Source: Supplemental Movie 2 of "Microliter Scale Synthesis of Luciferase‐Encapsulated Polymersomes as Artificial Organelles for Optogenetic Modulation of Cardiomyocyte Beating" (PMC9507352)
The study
The authors enclose Gaussia luciferase (GLuc), an enzyme that emits blue light (around 480 nm) when it oxidises its substrate coelenterazine (CTZ), in polymer vesicles (GLuc/PSomes). They load these into human cardiomyocytes derived from induced pluripotent stem cells (iPSC-CMs) and test how they behave there.

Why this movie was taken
To image luminescence at the cellular level. Left panel, labelled (A): iPSC-CMs without vesicles. Right panel, labelled (B): iPSC-CMs with internalized GLuc/PSomes; in the paper's luminescence experiments, cells were incubated with vesicles for 24 h and then washed. CTZ was added 2 s after the start of the recording. This is luminescence microscopy; the signal is shown in cyan on black, which we take to be a display colour. No cell or nuclear marker is described. Scale bars 100 µm. No clock is printed and the frame interval is not stated. The caption does not say whether the cells carry the light-gated channel used elsewhere in the study.

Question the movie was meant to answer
Does the luminescence signal change over the recording in either panel, and if so when, where and for how long?

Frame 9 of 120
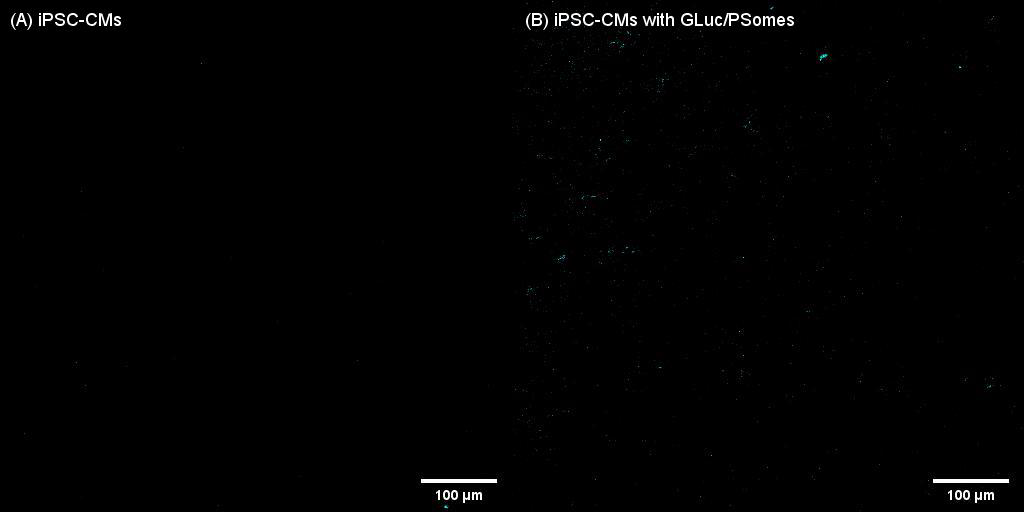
The two panels compare iPSC-derived cardiomyocytes with and without an added light-producing compartment. In the loaded cells, GLuc sits inside polymer vesicles, which cells of this kind probably take up by endocytosis and hold in endosomes or lysosomes. GLuc needs no ATP, only CTZ and oxygen, and it emits a photon as it oxidises CTZ. Light therefore requires CTZ to enter the dish, cross the plasma membrane and any endosomal membrane, and permeate the polymer wall, unless vesicles stuck to the cell surface or leaked enzyme meet it sooner. The experiment asks whether loaded cells light up after CTZ arrives, and how long they glow. The unloaded cells control for CTZ oxidising on its own.

The loaded culture has just begun to respond. Its output is flat and almost nil for seven frames, then roughly doubles at frame 8 and again at frame 9, as weak foci and a faint scatter appear, denser on one side. CTZ has probably reached the first enzyme. If frames are evenly spaced from the start and CTZ came at 2 s, each lasts at least about a quarter of a second. One focus glimmers from the first frame, so its early light is not a CTZ response. The unloaded culture stays dark except for one speck at its edge, absent at first and switching on at frames 7 to 8. No cell outlines are visible, so foci cannot be assigned to individual cardiomyocytes.

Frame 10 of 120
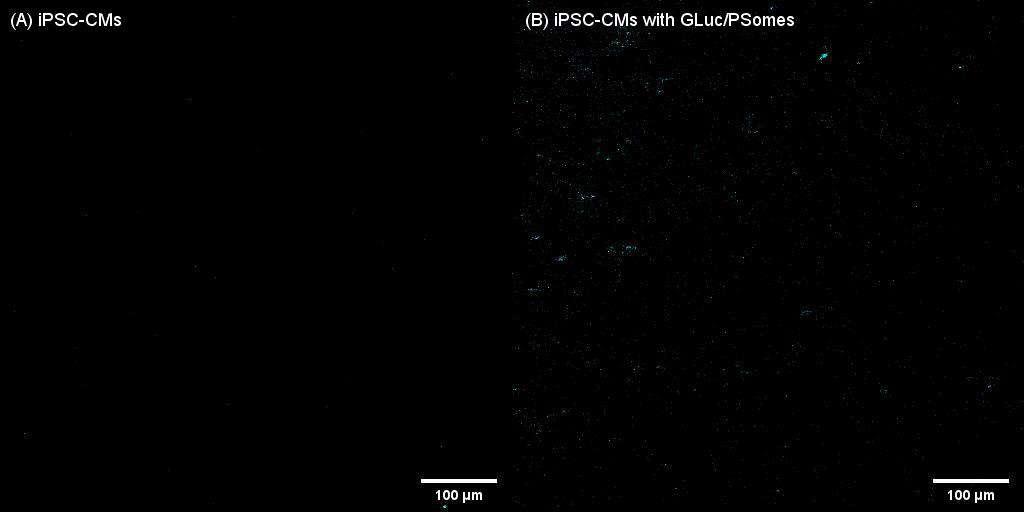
The GLuc in the loaded cardiomyocyte culture is oxidising CTZ faster. The light doubles again in this single step: several weak spots from the previous frame persist in place and strengthen, new ones join them, and the faint scatter thickens across the field. A fixed camera offset would not climb for three frames running or favour persistent spots, so early enzyme turnover is the best reading. The unloaded culture shows only its one edge speck, so CTZ oxidising on its own adds no detectable spread of light yet.

The rise is strongest on the side that was already denser. CTZ may be reaching those cells first, or they may hold more vesicles; uneven light collection could also contribute. The brightest spots could be vesicle clusters inside cells, but surface-bound vesicles or enzyme in leaky cells would meet CTZ with fewer barriers, and this frame cannot separate them.

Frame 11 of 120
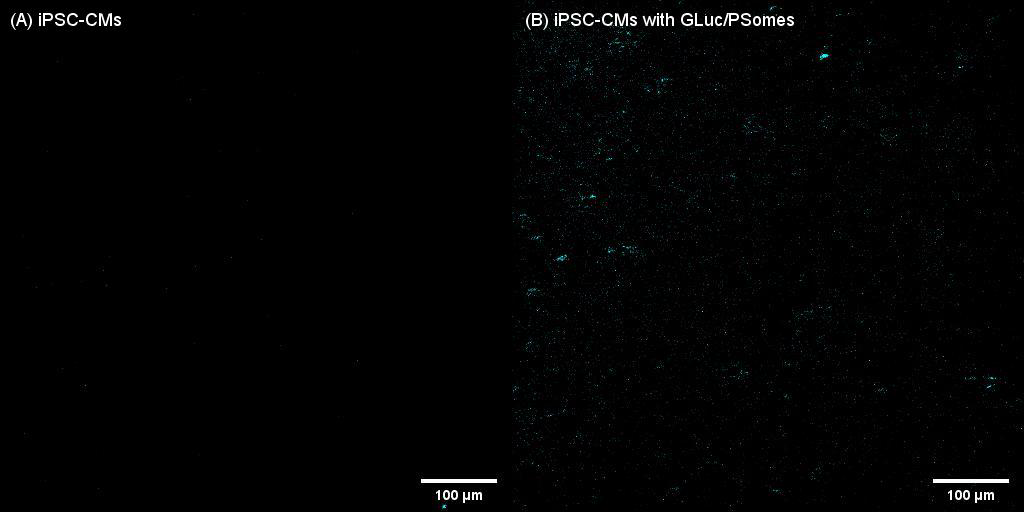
The loaded culture's GLuc is still turning over CTZ faster with each frame, and the light now multiplies about two and a half times in one step. The same foci brighten in place and the weak signal between them thickens. Foci that keep their positions suggest enzyme held in vesicles or vesicle clusters, in or on cells, because GLuc free in the medium would give a diffuse glow. The fainter scatter could be sparsely distributed vesicles, out-of-focus light or some released enzyme.

GLuc is known elsewhere for flash kinetics: a bright burst after it meets CTZ, then decline as the reaction inhibits the enzyme (PMC7324543). Its output also rises far more steeply than CTZ concentration (PMC3387026), so CTZ still mixing through the dish and crossing membranes could produce an accelerating climb. The side that led remains stronger, but the rest of the field also gains signal and no front sweeps across.

The unloaded culture stays dark apart from the speck at its edge. That speck was absent from the first frames and has brightened since it appeared, so it is not a camera defect; something there may be oxidising CTZ, or a glowing particle may have drifted in.

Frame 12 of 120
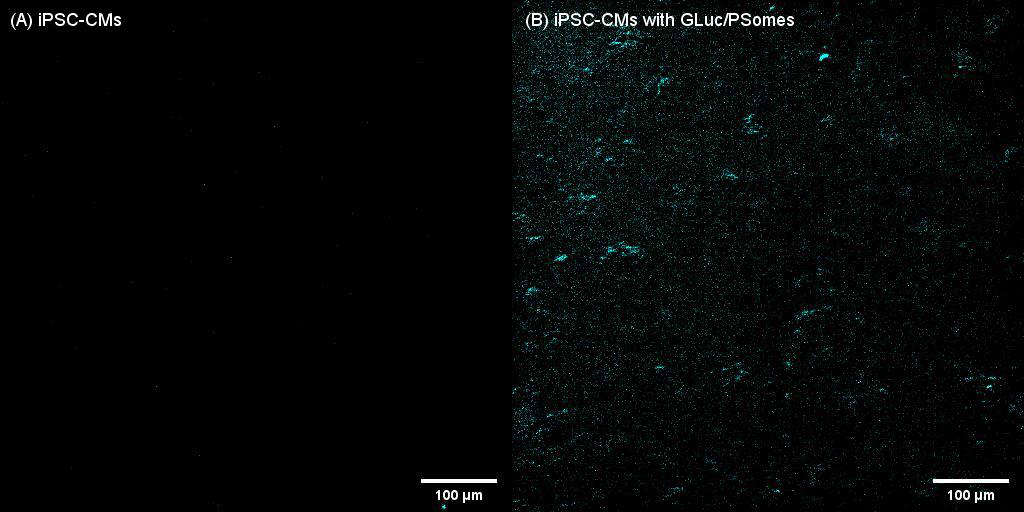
The loaded culture's GLuc is emitting faster still, and this is the largest step so far, with more than a threefold gain: established foci brighten in place, and faint patches from the previous frame become distinct foci across the field. Because these patches were already weakly lit, the cells probably began reacting at similar times and differ in how much enzyme they hold or how easily CTZ reaches it. The gain is still greatest on the side that led.

Many foci now resolve into short streaks and arcs roughly 20 to 50 µm long, far larger than a single polymer vesicle. They probably mark vesicle-rich regions of one or a few cardiomyocytes, perhaps endosomes packed around a dark nucleus, though no marker confirms this.

The scatter between foci also rises strongly. Sparse vesicles, out-of-focus light and released GLuc could all contribute, so not all the light can be assigned to internalized vesicles. The unloaded culture stays dark apart from its edge speck, which has more than doubled since frame 8 while the loaded cells were lighting up, so a response of that object to CTZ is possible.

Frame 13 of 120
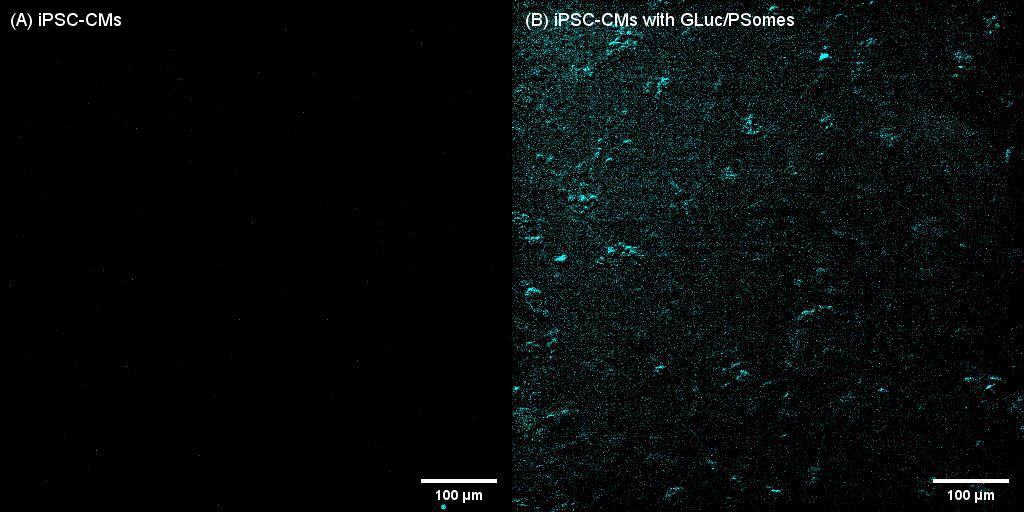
The loaded culture's GLuc is still accelerating, so CTZ supply to the enzyme has probably not yet levelled off. Foci hold their positions and gain the most brightness, while the weak light between them grows by a larger proportion, almost doubling. Dim regions may be catching up as CTZ reaches sparser or less accessible enzyme, but the display hides the faintest light and so exaggerates proportional gains in dim areas. Only a small fraction of the brightest foci is at the display limit.

Some of this weaker light has structure: faint patches about 40 µm across emerge on the dimmer side, and one focus extends into a curved, broken outline. These are plausible cell-sized regions with vesicles spread through the cytoplasm or around a dark nucleus, though vesicles stuck along cell edges could look similar. The smoother remainder could still be out-of-focus light or released GLuc.

The unloaded culture shows no comparable glow, so the spreading light depends on the loaded enzyme.

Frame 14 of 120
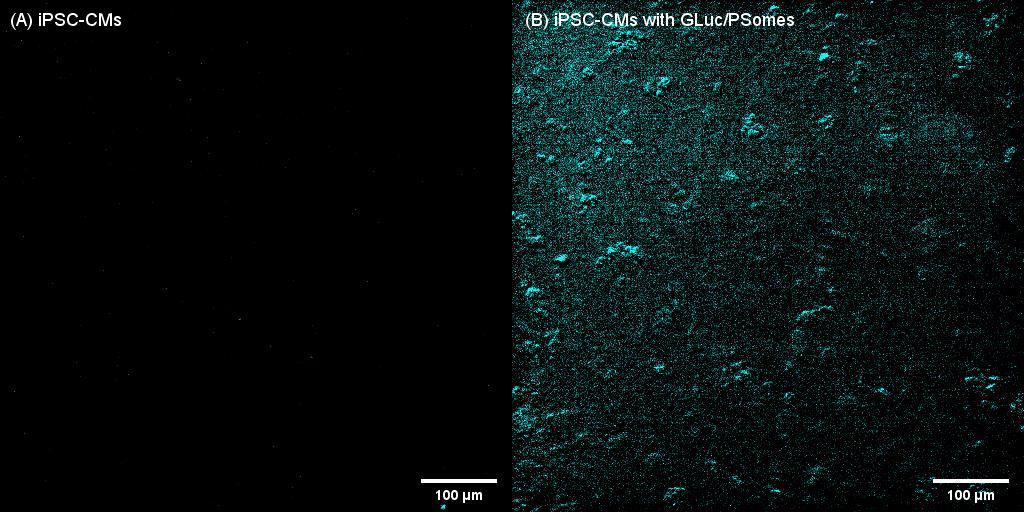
The loaded culture's GLuc output makes its largest step of the climb, so CTZ is still reaching enzyme faster than enzyme is being lost. Foci stay in place and brighten by about a third, while the weak light between them rises by well over half on both sides of the field. The spreading glow fits CTZ reaching sparsely distributed vesicles, but scattered light and enzyme released into the medium would also produce a smooth haze.

Fainter enzyme-bearing regions now emerge as arcs and patches a few tens of micrometres across, consistent with parts of cells that hold fewer vesicles. However, several foci now show a dark margin on the same side, like relief shading. Their arc shapes may therefore be partly optical or processing effects, which weakens my earlier suggestion of endosomes around a nucleus.

The unloaded culture has no comparable glow, so even the diffuse light in the loaded cells depends on the GLuc vesicles.

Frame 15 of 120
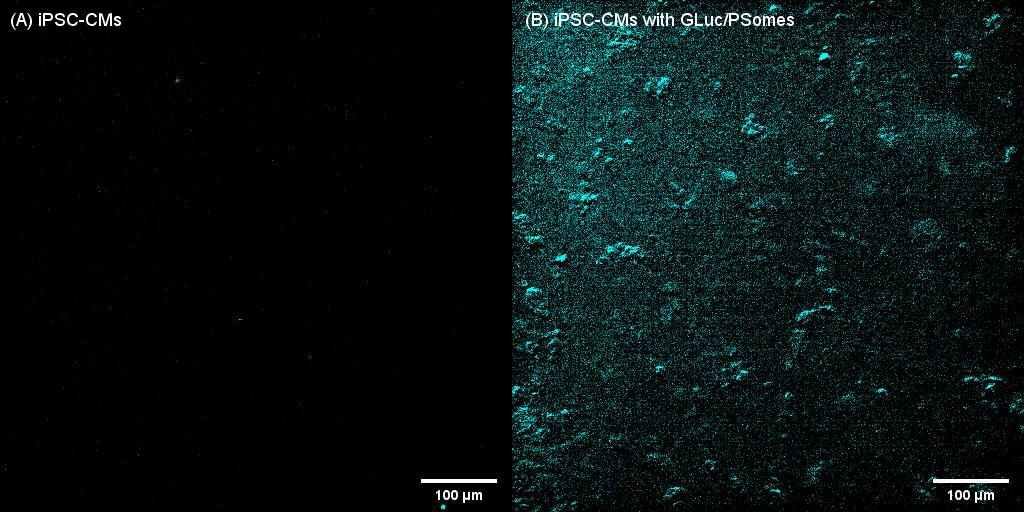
The loaded culture's GLuc output is still rising, but this step of about an eighth is much smaller than the last, so CTZ supply and enzyme turnover may be approaching balance. Foci and the light between them gain by about the same proportion, on both sides of the field. One interval cannot establish a plateau.

Some weaker regions fill in: a rounded patch about 40 µm across on the dimmer side becomes clearer, and the curved focus gains a faint tail. Both probably mark cells or cell borders carrying fewer vesicles, with CTZ still reaching their enzyme.

The unloaded culture also begins to respond, hundreds of times more weakly. A very faint scatter, visible only after strong brightening, appears across its field, and a few specks strengthen abruptly. CTZ is known elsewhere to emit without luciferase when it meets superoxide, including that made by resting cells (PMC4927601), so weak oxidation in the medium or cells is a plausible source. The scatter is denser on the same side as in the loaded culture, which hints that light collection is uneven across the field.

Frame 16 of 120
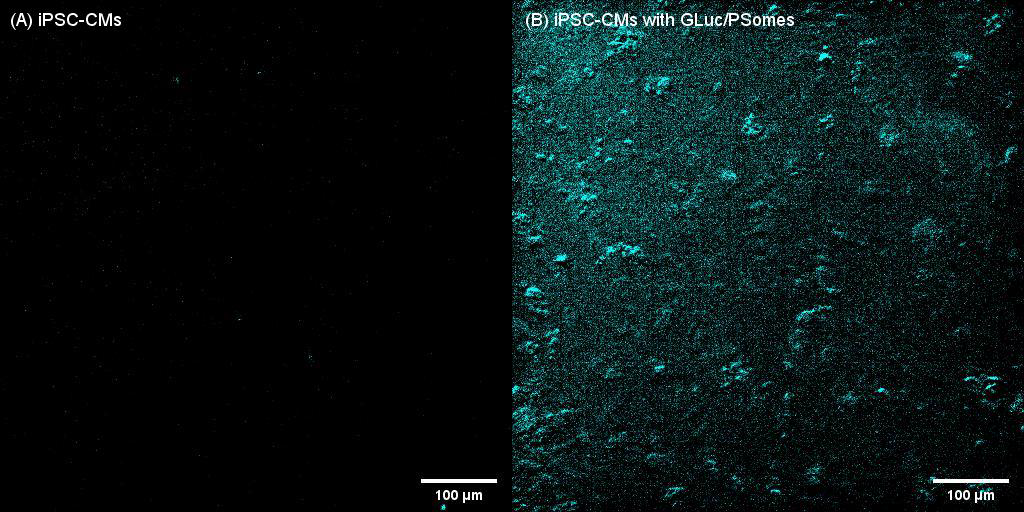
The loaded culture's GLuc output rises once more, by about a tenth, with the light between foci gaining slightly more than the foci themselves. The gain reaches every part of the field, including the rounded patch on the dimmer side, so no region is yet clearly past its peak and CTZ supply still matches or exceeds enzyme loss. The steps are shrinking, however, as expected when supply and turnover approach balance. The foci still hold their positions, as expected for enzyme retained in or on cells.

The unloaded culture's very faint scatter also strengthens, by more than half, and remains densest on the same side as the loaded glow. Its brightness is still below one hundredth of the loaded signal, so CTZ oxidation without added enzyme is detectable but negligible beside GLuc. Its few specks persist.

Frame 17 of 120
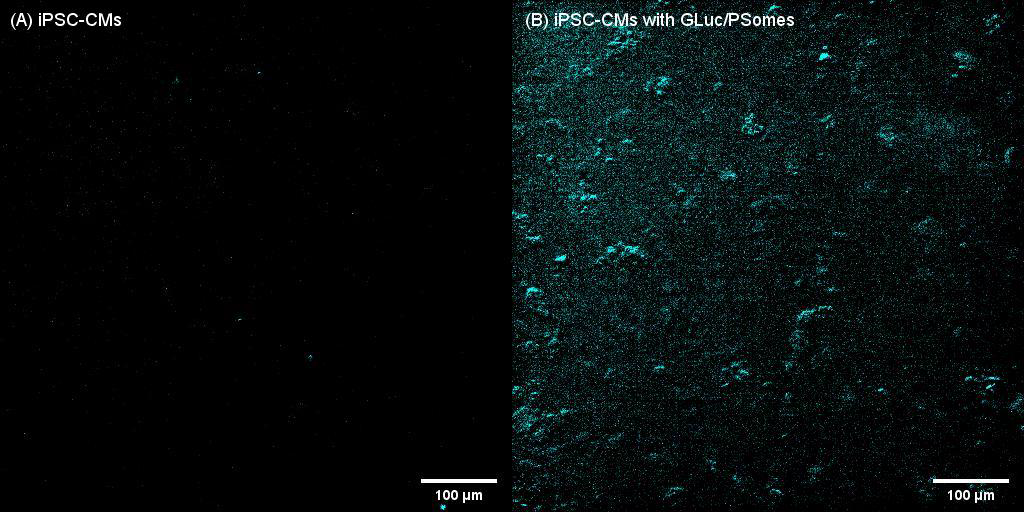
The loaded culture's GLuc output now falls for the first time, abruptly: well over a third of the displayed light is lost in one frame. The weak light between foci thins across the field, and foci lose about a quarter of their brightness without moving. The balance I inferred between CTZ supply and turnover was therefore a brief peak, though one frame cannot yet establish sustained decay.

A quick turn from peak to decline fits GLuc's known flash kinetics, in which the reaction itself inhibits the enzyme (PMC7324543). Dilution of a concentrated CTZ pulse as it mixes into the dish could also do it, because GLuc output falls much more steeply than CTZ concentration (PMC3387026).

The foci dim proportionally less than the haze. Accessible or released GLuc could be fading first, but the display's cut-off in dim areas would produce the same contrast.

In the unloaded culture, the very faint scatter still strengthens slightly, so its weak CTZ oxidation has not yet turned.

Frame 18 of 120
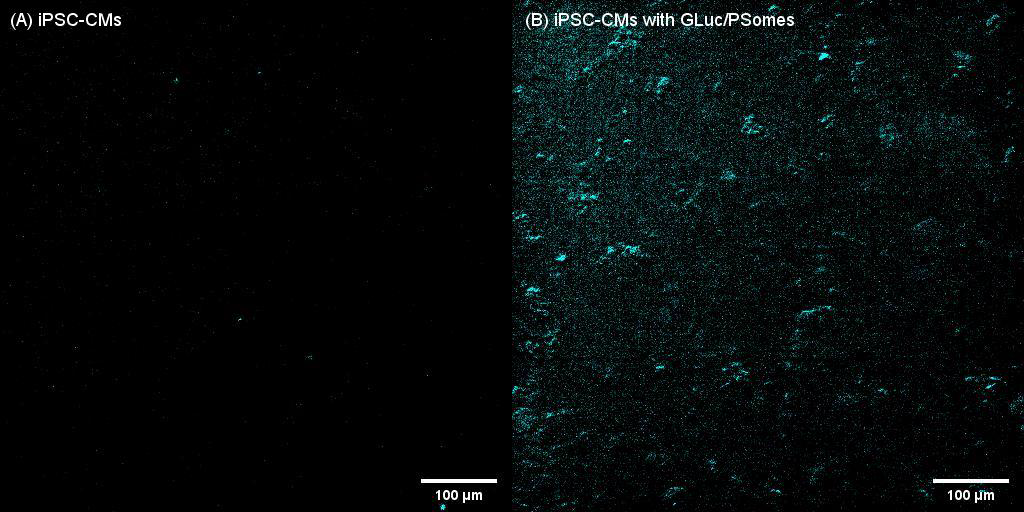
The loaded culture's GLuc output falls again, by almost another quarter. Two frames after the peak at frame 16, less than half of the displayed light remains, so this is a real fall and not flicker. Every part of the field falls by a similar proportion.

The decline also reaches structured signal: the cluster of streaks on the side that led shrinks, the curved focus dims along its streak and tail, and the rounded patch on the dimmer side fades. Enzyme held in or on cells is therefore probably slowing too, which weakens my suggestion that accessible or released GLuc fades first. GLuc inhibition during turnover, CTZ running out locally, or a CTZ pulse diluting as it mixes would each produce this. The synchrony across the field suits a shared cause such as falling CTZ, but a change of camera setting cannot be excluded.

The densest foci keep their positions and remain bright, so the enzyme there is still working. The unloaded culture keeps its very faint scatter and a few specks.

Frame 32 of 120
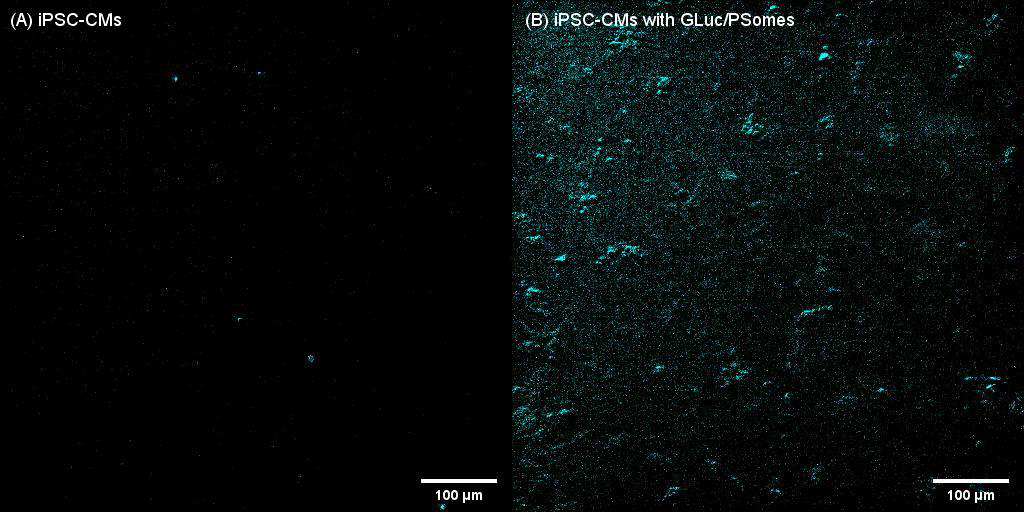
The loaded culture's GLuc has settled from its brief peak into a long, nearly steady glow. The steep fall at frames 17 and 18 stops almost at once: the light levels off by frame 19 at under half of the peak, recovers by roughly a tenth around frames 23 to 24, and is then close to flat, ending where it stood at frame 18. Most foci stay lit in place. The response so far is a short burst followed by a plateau.

Persistent output means that active enzyme and CTZ are both still present, so complete local CTZ exhaustion or rapid loss of all GLuc is unlikely. The burst could be readily reached enzyme firing and becoming inhibited, or a concentrated CTZ pulse before it mixed. Slow CTZ entry through cell membranes and polymer walls may then ration turnover in the remaining enzyme.

In the unloaded culture, the very faint scatter rises a little further and then holds through frame 32. Two isolated specks brighten, one about threefold without moving. CTZ oxidising in the medium, on debris or in dying cells could explain these, and the scatter remains tens of times weaker than the loaded glow.

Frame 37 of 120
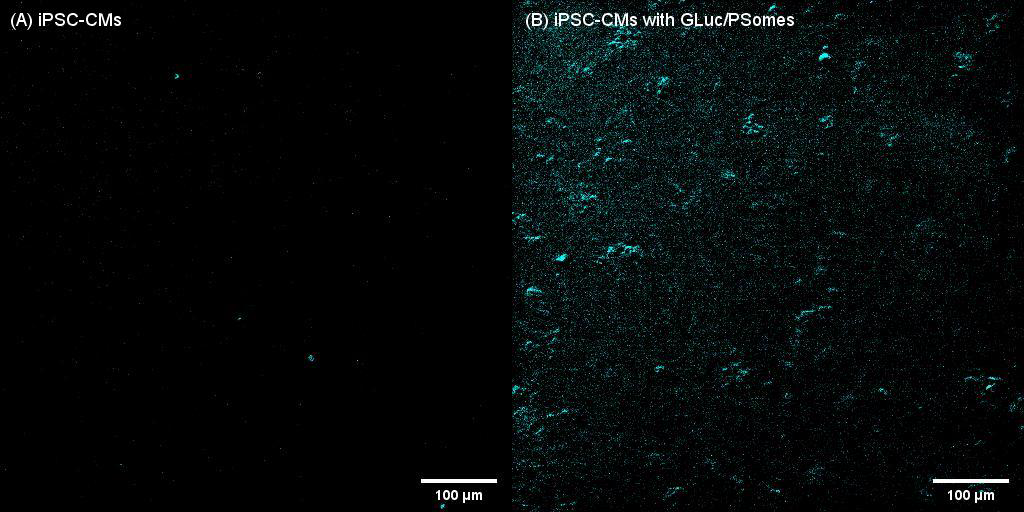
The loaded culture's GLuc keeps glowing, but its output slips by roughly a tenth, mostly over frames 32 to 34. The weak light between foci loses somewhat more than the foci, and several fainter streaks and patches lose signal. The dense foci may hold more enzyme, or CTZ entry may limit their rate, so that some GLuc can be inhibited before their output falls; the display cut-off also exaggerates loss in dim areas. Gradual GLuc inhibition or a falling CTZ supply would both explain the drift.

The foci show no displacement, so the enzyme stays where it was and no spreading cloud marks a burst of release. Nor is beating visible, but the long exposures probably needed for luminescence could average it out.

The unloaded culture's very faint scatter thins by about half over frames 34 to 36, so its weak enzyme-free CTZ oxidation is probably fading too, although light this near the display cut-off exaggerates the drop. Its few specks persist.

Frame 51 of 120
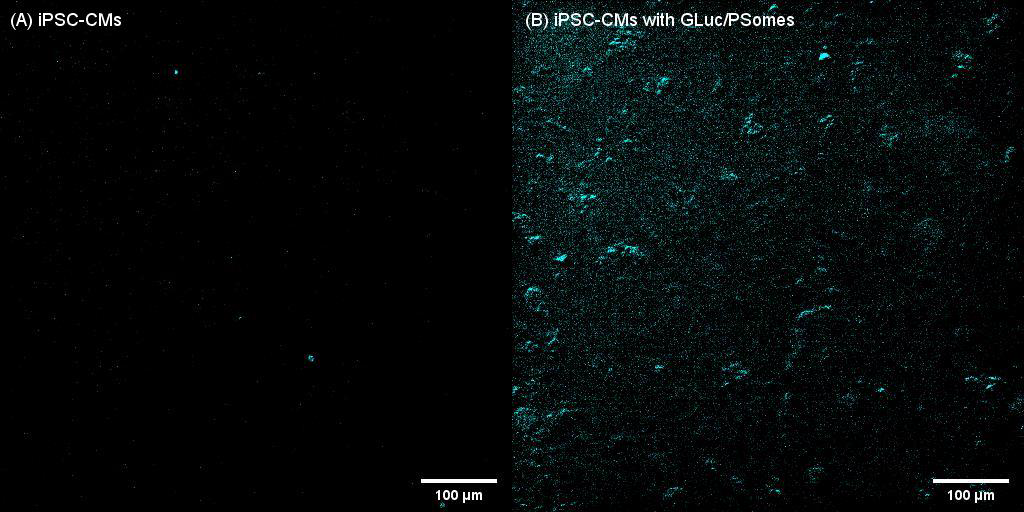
The loaded culture's GLuc keeps working at a nearly steady rate. The weak light between foci fluctuates without a net loss, so the downward drift I described in the last note does not continue over this interval, and any decline is now too slow to separate from flicker. Some rounded, cell-sized patches look clearer now, but they come and go, so they are not evidence of newly active cells. The foci stay lit in place, and few of them are at the display limit, so their steadiness is real: it fits enzyme retained in or on cells and supplied by slow CTZ entry.

In the unloaded culture, one speck shifts by roughly 5 µm while another stays put. That rules out drift of the whole field, and the moving speck is more probably loosely attached debris or a dying cell. The very faint scatter across the field persists at its lower level, still far below the loaded glow.

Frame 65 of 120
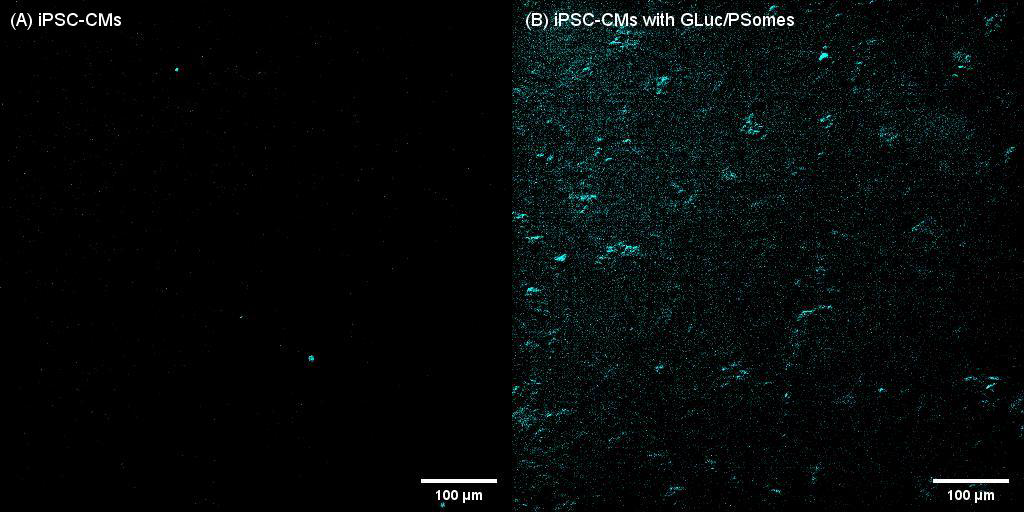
The loaded culture's GLuc output is drifting down again, slowly enough that only this longer interval separates the loss from flicker. The light dips by about a tenth near frame 58, largely recovers, and ends roughly 5% lower, with the haze losing slightly more than the foci. Individual arcs and patches change no more than this, so no single cell can be seen shutting down. The near-steady rate I described last time was therefore probably part of a slow decline.

The foci stay lit in place about fifty frames after the peak, so retained enzyme still receives CTZ and oxygen. Gradual GLuc inhibition or falling CTZ would both fit.

In the unloaded culture, the few specks persist: the fixed one brightens by about a quarter, and the moving one shifts by another 4 µm. A faint scatter remains but does not grow into a glow like that of the loaded cells.

